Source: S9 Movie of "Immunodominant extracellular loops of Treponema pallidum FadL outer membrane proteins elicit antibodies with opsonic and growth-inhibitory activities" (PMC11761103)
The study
The authors immunize rabbits and mice with extracellular loops of outer membrane proteins of the syphilis spirochete T. pallidum (TPA), displayed on a thioredoxin scaffold. They test what the resulting sera, and sera from infected animals, do to live spirochetes, both with macrophages and in culture without them.

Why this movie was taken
It belongs to the culture tests with mouse sera. TPA of the Nichols strain were grown with Sf1Ep cottontail rabbit epithelial cells in TpCM-2 medium under low oxygen for seven days, with 5% pooled, heat-inactivated mouse serum against TP0751, a periplasmic protein; this serum is one of the controls. Companion movies show other sera. The film is darkfield microscopy in a single grey panel: there is no fluorescent marker, and brightness is scattered light. The paper does not say whether the filmed sample came from the supernatant or from the trypsin-released fraction. No clock or scale bar is shown, and the frame interval is not stated.

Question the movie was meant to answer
After seven days with this serum, what do the spirochetes look like, do they move and how, and is there other material in the field?

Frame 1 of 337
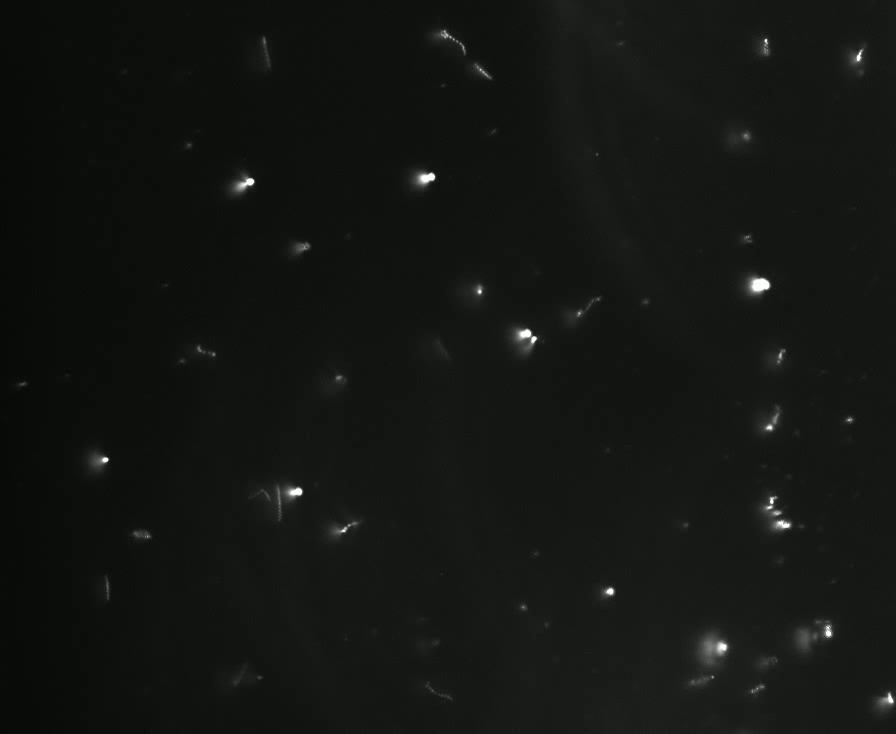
Treponema pallidum is a thin, helical spirochete that depends on host cells. Here it has grown for a week beside rabbit epithelial cells, which in this culture system support its slow multiplication. Its flagella lie in the periplasm, between the peptidoglycan-covered inner membrane and a fragile, protein-poor outer membrane. When they rotate, they bend and roll the whole cell body, so motility reports an energised cell with a working envelope. Antibodies that bind exposed loops of outer membrane proteins could disturb that envelope. TP0751 has been reported as a surface adhesin (PMC5040251), but later work places it in the periplasm and finds that its antibodies do not opsonise (PMC7521688). If it is periplasmic, anti-TP0751 should not reach it while the outer membrane is intact. Heat inactivation removes complement, so this control asks how treponemes fare in immune serum without an expected surface target.

After seven days, slender spirochetes are still present, scattered and mostly single. Several keep regular turns, which scatter light as rows of fine beads; some cells are nearly straight, others curved or bent. Short or faint ones may be tilted or out of focus rather than broken. Among them lie much brighter round particles, singly or in pairs, probably vesicles or debris from host cells or medium, with their flares being optical. No whole epithelial cell is recognisable. Preserved helices suggest largely intact cells, but one frame cannot show motility or viability.

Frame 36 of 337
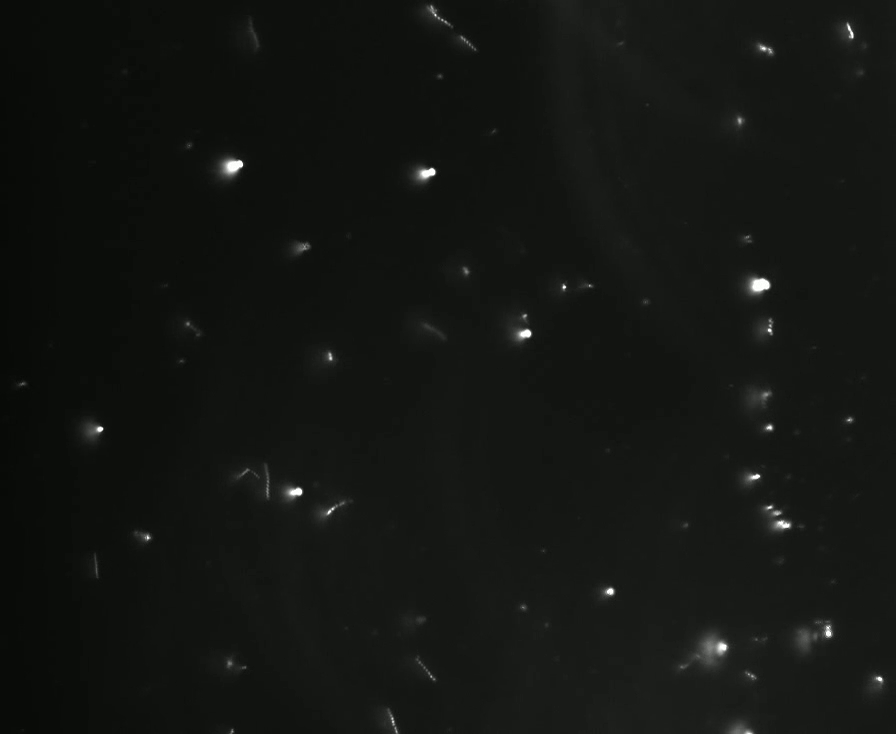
The treponemes are being carried by fluid, and their own activity shows, if at all, in changes of shape and attitude. Many cells shift in the same direction, together with some round particles that cannot swim, while other particles stay put, probably stuck to the glass. This shared travel is therefore flow, not swimming.

One short treponeme near the upper edge is an exception: it stays in place yet goes from steep to forked, hooked, flat and finally oblique. It is probably tethered, and either its periplasmic flagella flex it or thermal motion rocks it.

Within the drift, the long cell beside a fixed particle straightens and then curves again, while its V-shaped neighbour keeps its kink. The hooked cell in the end-to-end pair also straightens. Flagellar flexing fits these changes, but tumbling could contribute. The two paired cells keep their spacing, so they may be joined, perhaps as daughters of transverse division.

One spot lengthens into a faint filament and then shrinks back to a spot, supporting the view that some short forms are tilted spirochetes. One apparent particle pair was only a chance overlap: its smaller member drifted past the fixed one.

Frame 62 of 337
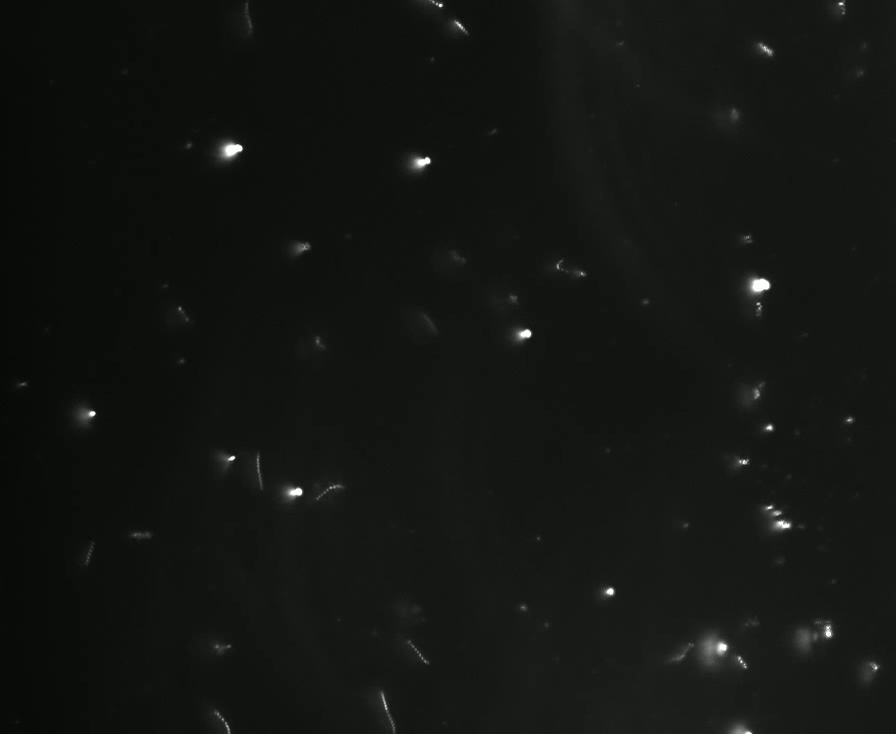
Two treponemes change shape and attitude without travelling, which is better evidence of their own movement than anything in the drifting population. The short cell at the upper edge of the field, near the row of bright particles, still holds position while swinging between steep, flat and oblique; another, to the left of centre in the lower half, also stays put and spreads from a compact form into a flat beaded filament. Neighbours flow past, so these two are probably tethered to the glass or lie in slow fluid close to it. Rotating periplasmic flagella would flex a held cell this way, though thermal wobble remains possible.

Among the drifting cells, the V-shaped treponeme shrinks to a compact bright spot, probably by turning end-on, although folding would look similar. Two central spots resolve into one hooked cell, so bright dots can be parts of spirochetes, and counting round particles overstates debris. The end-to-end pair still travels together, and helical turns persist.

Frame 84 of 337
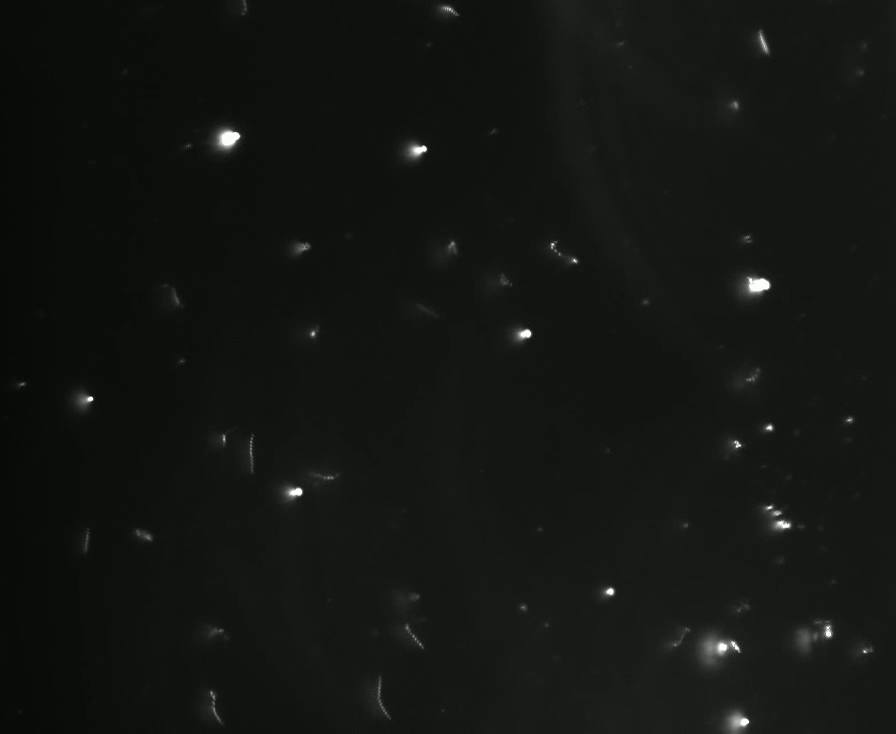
The treponemes keep changing shape and attitude in the slow drift, and the two stationary cells still give the best evidence of activity. The short one near the upper edge swings from oblique to steep midway, then stays steep; the lower-left one shrinks to a spot, then reopens as a short oblique form. Both remain in place, as expected of tethered cells driven by periplasmic flagella, though passive rocking is not excluded.

Among drifting cells, the treponeme beside the fixed particle turns its arch into a shallow trough. Flagellar bending could do this, but so could a curved cell rolling over. The central hooked cell opens into a beaded curve, retaining its turns.

The compact bright body beside the long, nearly straight cell dims into a short upright streak, probably a spirochete turning out of end-on view. On the right, a beaded treponeme drifts into overlap with a fixed bright particle; this is not evidence of binding. No cell clearly swims against the flow.

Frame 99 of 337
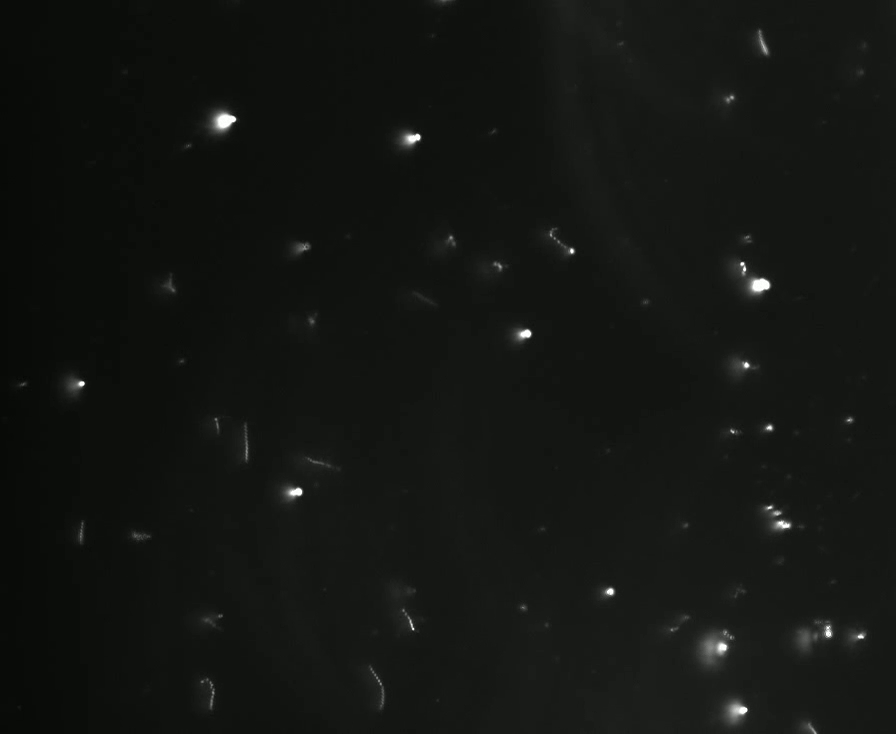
The clearest sign of activity now comes from two drifting treponemes near the bottom centre, which change shape repeatedly while flow carries them slowly. The upper one hooks, reopens, arches again and ends as an oblique rod. The lower one alternates between bowed or kinked and almost straight, its curve changing sides several times and finishing opposite to where it began. Rotating periplasmic flagella may drive the hooking of the upper cell, which is harder to explain by rolling alone. For the lower one, rolling of a fixed bend explains the reversals and the straight views between them; such rolling may itself be flagellar or Brownian.

The treponeme beside the fixed particle also goes from trough to arch and then nearly straight, which a roll would produce as readily as flexing. The former V-shaped cell now shows a bright and a faint arm meeting at a bright corner, so its compact phase was tilt, and its kink has lasted. The stationary lower-left cell flattens, whereas the one at the upper edge stays steep, so evidence for activity is uneven.

On the right, the beaded treponeme drifts clear of the bright particle, confirming a passing overlap. Visible turns persist, with no clear swimming against the flow.

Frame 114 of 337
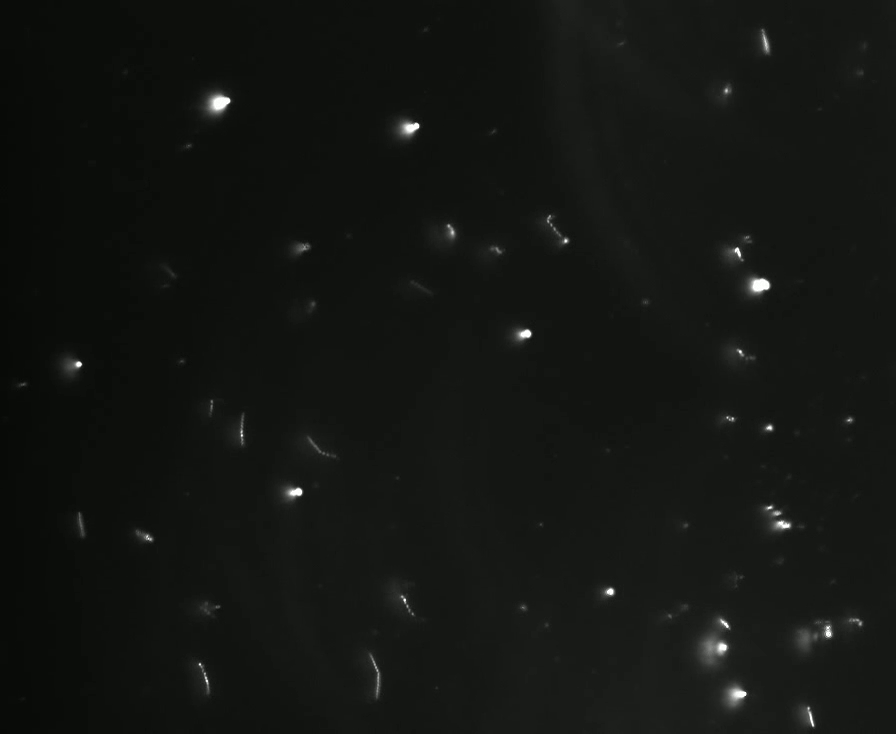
Drifting treponemes keep bending and reopening, which supports intermittent activity of their periplasmic flagella. Of the two cells near the bottom centre, the upper again goes from rod to hook and back. The lower passes from bowed to nearly straight, bends the opposite way, straightens, and ends with its curve facing the original side. That sequence of bend, straight view and opposite bend is what a kinked cell shows as it rolls about its long axis, so it is weak evidence for flexing; the upper cell's repeated hooking is better. Hooked at the start, the cell at the lower left opens into a gently curved rod. The one beside the fixed particle sinks from nearly straight into a trough.

Travel remains flow: round particles and cells shift together, while fixed particles stay put. Of the stationary cells, the lower-left one contracts from a flat filament to a compact oblique form, whereas the upper one remains steep.

The central treponeme keeps its beaded turns and carries a bright dot at one end. Because the dot travels with it, this is more likely a tilted tip or attached material than a chance overlap; a membrane bleb cannot be excluded.

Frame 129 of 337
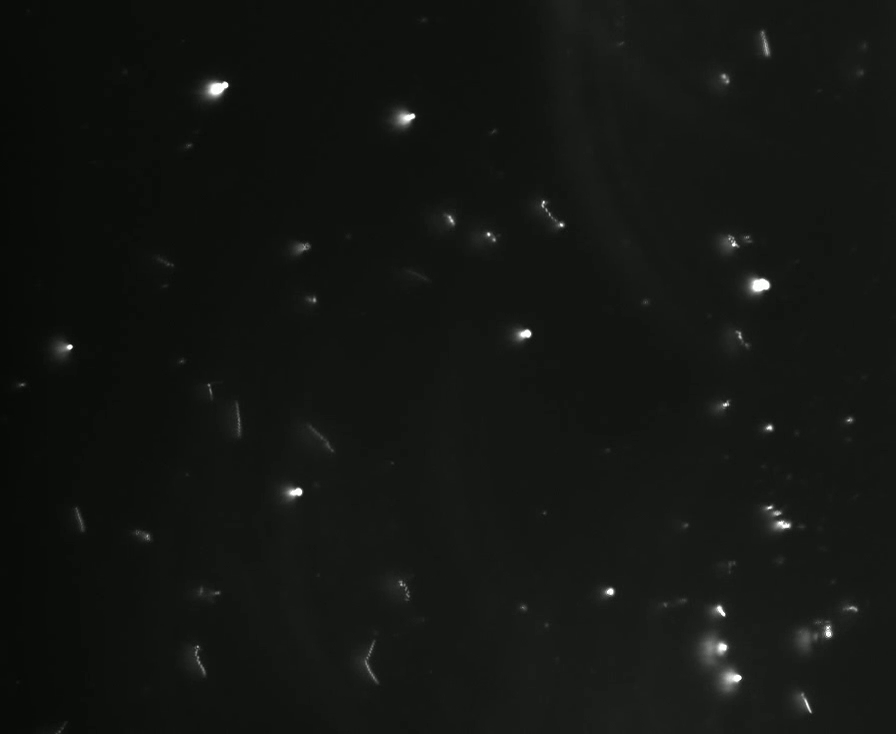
The treponemes continue to bend and reopen as flow carries them, and the lower cell near the bottom centre now bends most strongly. It goes from a shallow bow to nearly straight, then kinks the opposite way into a sharp V within a few frames. Its ends stay about equally far apart, so a cell with a fixed kink rolling about its long axis could look the same; this cell alone does not prove flexing. Better evidence comes from the upper cell, which hooks, straightens, foreshortens and hooks again, ending as a beaded curve, and from the lower-left treponeme, which changes from a gentle curve to a hooked end. Periplasmic flagella probably contribute to both, with tumbling superimposed.

The cell beside the fixed particle goes from trough to arch, then nearly straight. The two stationary cells barely change, so their activity is intermittent or was partly passive. The central treponeme keeps its helical turns and its bright end as it drifts; no cell shows clear swimming.

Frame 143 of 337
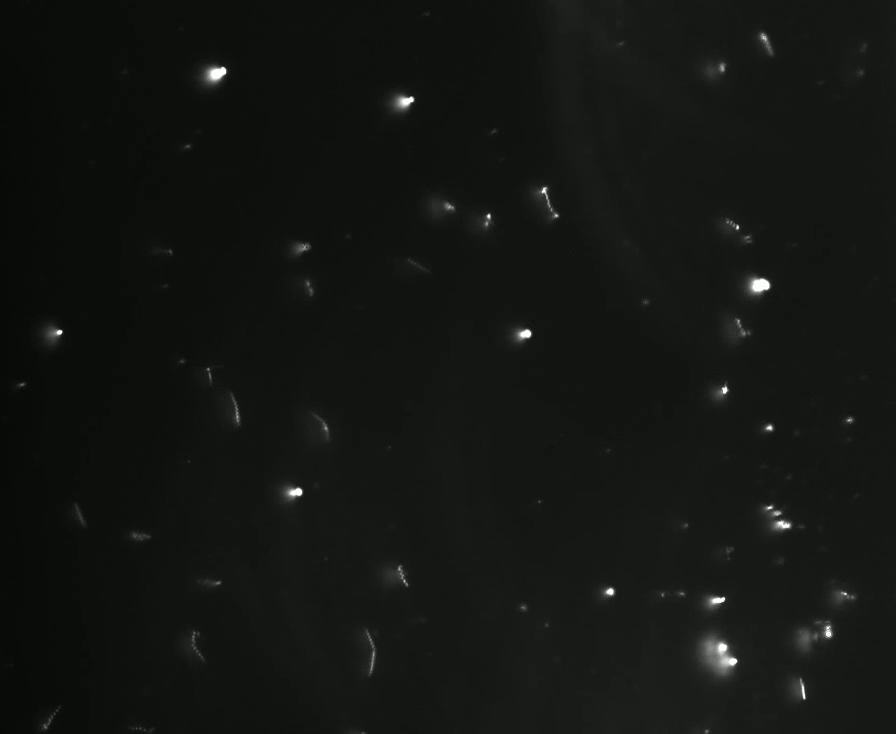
The treponemes keep changing shape in the drift, and the lower cell near the bottom centre changes fastest. Its V opens to nearly straight, re-forms on the original side, flips to the opposite side within a few frames, then relaxes into a shallow bow. Rolling of a kinked cell explains the flips, and the softer final bend may be the same kink seen partly edge-on; flexing by the periplasmic flagella could add to it. Its upper neighbour again alternates between rod and hook, and the cell beside the fixed particle goes from nearly straight to trough, back, then to an arch.

The stationary lower-left cell re-extends from a compact oblique form to a flat one, so its movement has resumed modestly; the upper one stays steep.

The central treponeme turns steeper with its beading preserved. Both ends are bright, favouring tilted tips over the single attached particle or bleb considered earlier. Round particles share the drift, and another beaded cell is carried in at the lower-left edge, so travel remains flow.

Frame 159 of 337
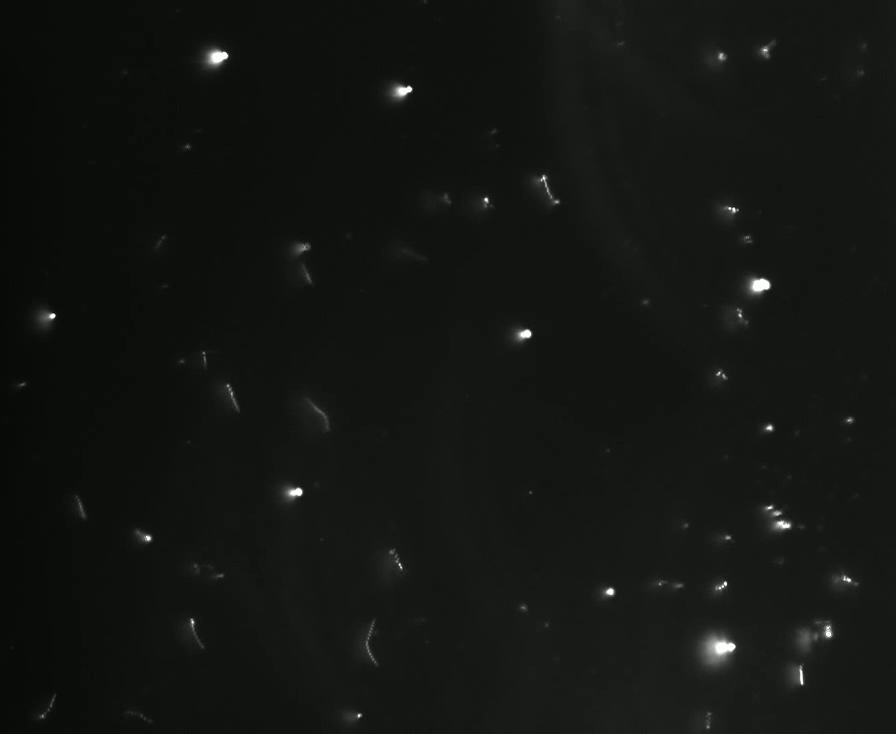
The treponemes remain flexible in the drift, and both stationary cells now change together with no net travel. The upper one, steep for so long, collapses into a compact, forked form, while the lower-left one goes from flat to a bright spot, so its activity or passive rocking has resumed. Turning end-on explains the spot as well as bending does.

The lower cell near the bottom centre crosses from a bow through straight to a kink on the opposite side, straightens, then kinks again on that same side. A kinked cell rolling partly round and back would look like this, so the return to the same side does not by itself show flexing by periplasmic flagella. The long cell drifting away from the fixed particle alternates between arch, straight and trough.

On the right, two compact bright bodies resolve into short beaded cells, so part of the apparent debris is foreshortened spirochetes with turns intact. A smaller round particle drifts into overlap with a large fixed one, another chance pairing. Travel is still flow.

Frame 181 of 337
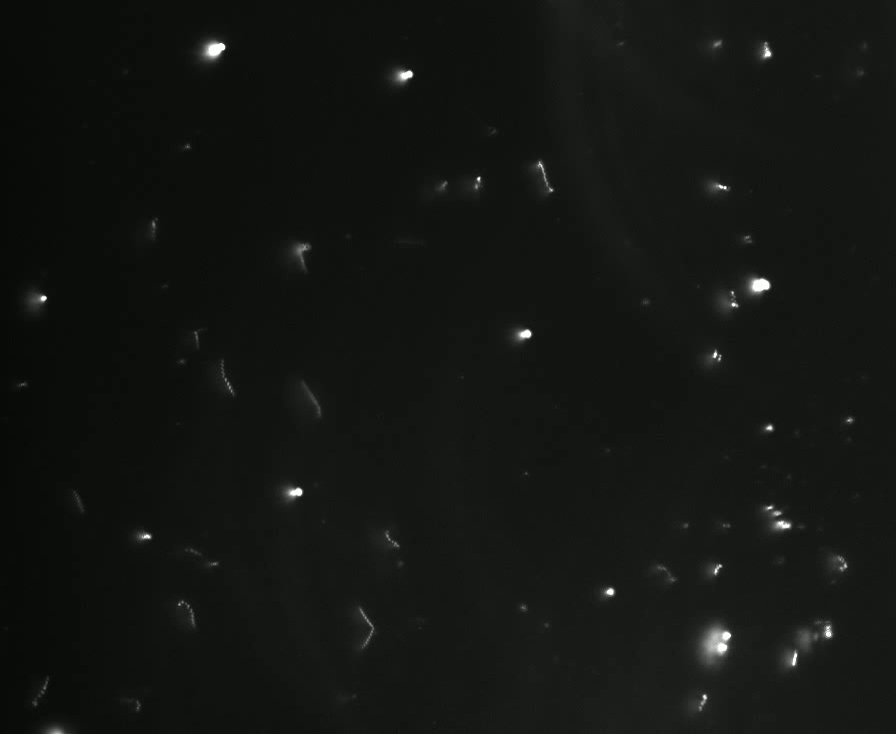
The treponemes keep changing shape as they drift, but the lower cell near the bottom centre now looks more like a kinked cell rolling than one that straightens and folds. It opens its kink early and passes through weak bows that switch sides several times within a few frames, then kinks to the opposite side and holds a sharp V, its arms about 60° off a straight line. Its ends draw only a few per cent closer in the V, much less than a simple hinge would give, so a standing kink near mid-body, turned in and out of the plane of view, explains much of the change. That turning may be driven by the periplasmic flagella or be Brownian. The lower-left drifting treponeme progressively curls one end into a hook, its beaded turns still visible, as expected if periplasmic flagella bend that end. The long cell left of centre curls, straightens and bends again.

The stationary upper cell opens from its forked form into an arch, then swings through oblique to steep; the lower-left one briefly extends, then returns to a compact form. In contrast, the central treponeme drifts with little change of shape, so activity varies between cells.

The smaller round particle separates from the large fixed one, confirming chance overlap. Travel is still flow.

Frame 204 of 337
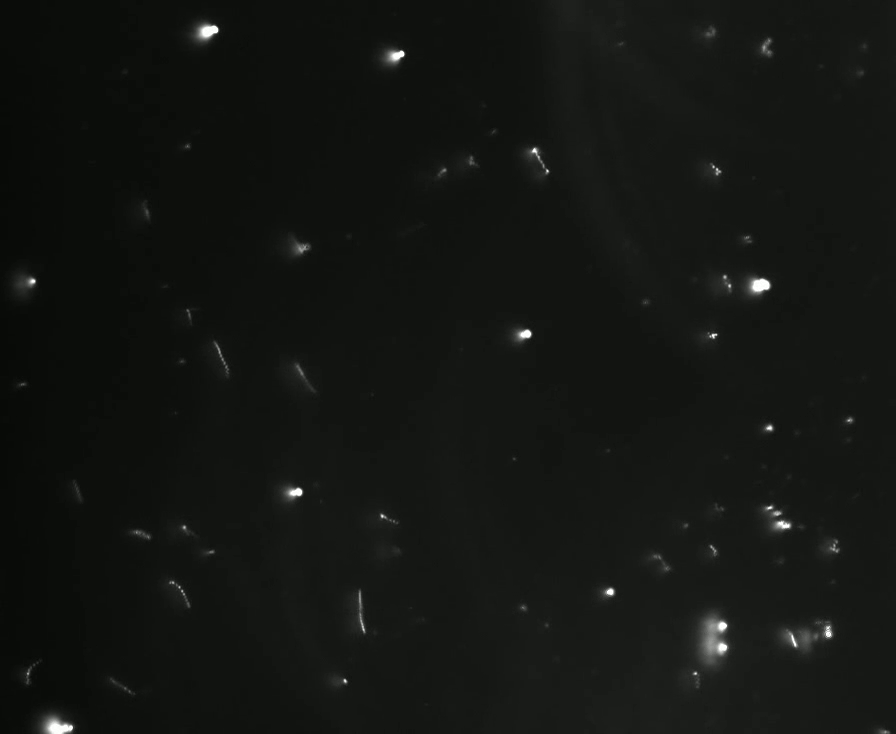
The treponemes go on changing shape, while the lower cell near the bottom centre keeps its V on one side for most of the interval. Its kink softens somewhat and sharpens again, then opens to nearly straight within a few frames at the end. A standing kink rocking about the long axis explains this at least as well as reshaping by periplasmic flagella, so this cell does not settle the question.

Better evidence of flexing is the lower-left drifting treponeme, which uncurls its hook into a gentle arch with beaded turns still visible; the hook was reversible rather than permanent damage. Below it, one cell opens from a hook into an oblique rod while another bends one end.

Both stationary cells change without net travel: the upper one alternates between steep and curved or compact forms, and the lower-left one extends from a spot into a short filament. The central treponeme changes little and keeps both bright ends. Cells and loose particles still share the drift, so no swimming is evident.

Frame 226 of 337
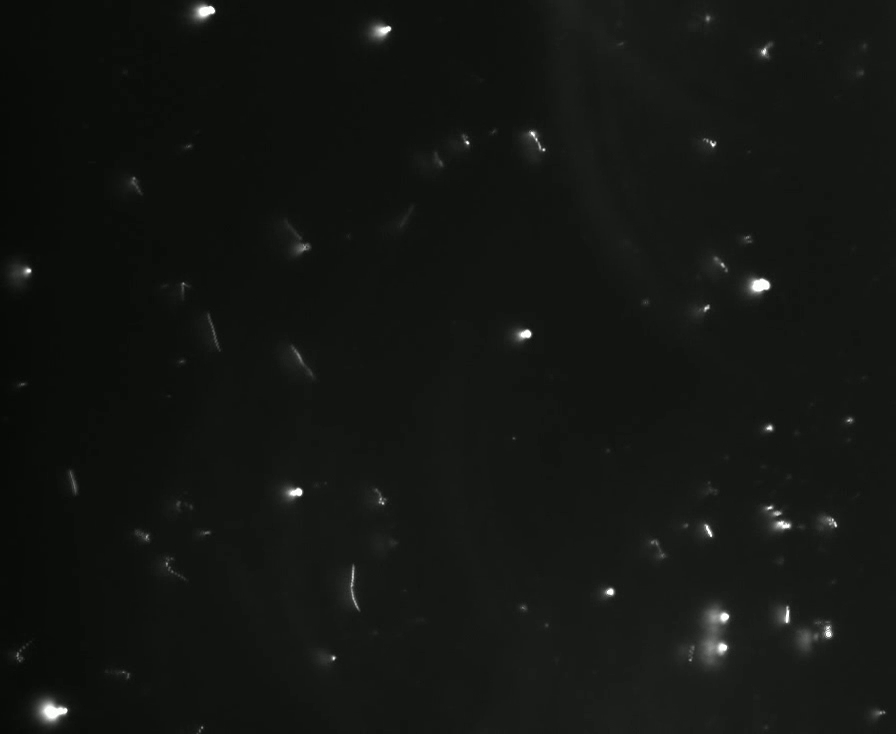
The treponemes keep changing shape as they drift, and the lower cell near the bottom centre reverses its bend quickly again. Nearly straight at first, it kinks to one side, flips within a few frames, then holds a shallow bow on the opposite side. Rolling of a mid-body kink explains the flip, and the gentler bow may be the kink held partly edge-on; reshaping by periplasmic flagella could add to it. Its upper neighbour ends hooked, and the lower-left drifting treponeme goes from an arch to a sharper bend, beaded turns still visible.

The two stationary cells change again without net travel: the lower-left one contracts from a flat form to a compact one, and the upper one alternates between curved and forked.

On the right, two drifting cells show as short bright rods: one swings from oblique to upright, and the other brightens, probably by turning or entering focus. Neither visibly bends, so tumbling may suffice. The smaller of the two large round particles below them continues to drift away from the fixed one. Travel remains flow.

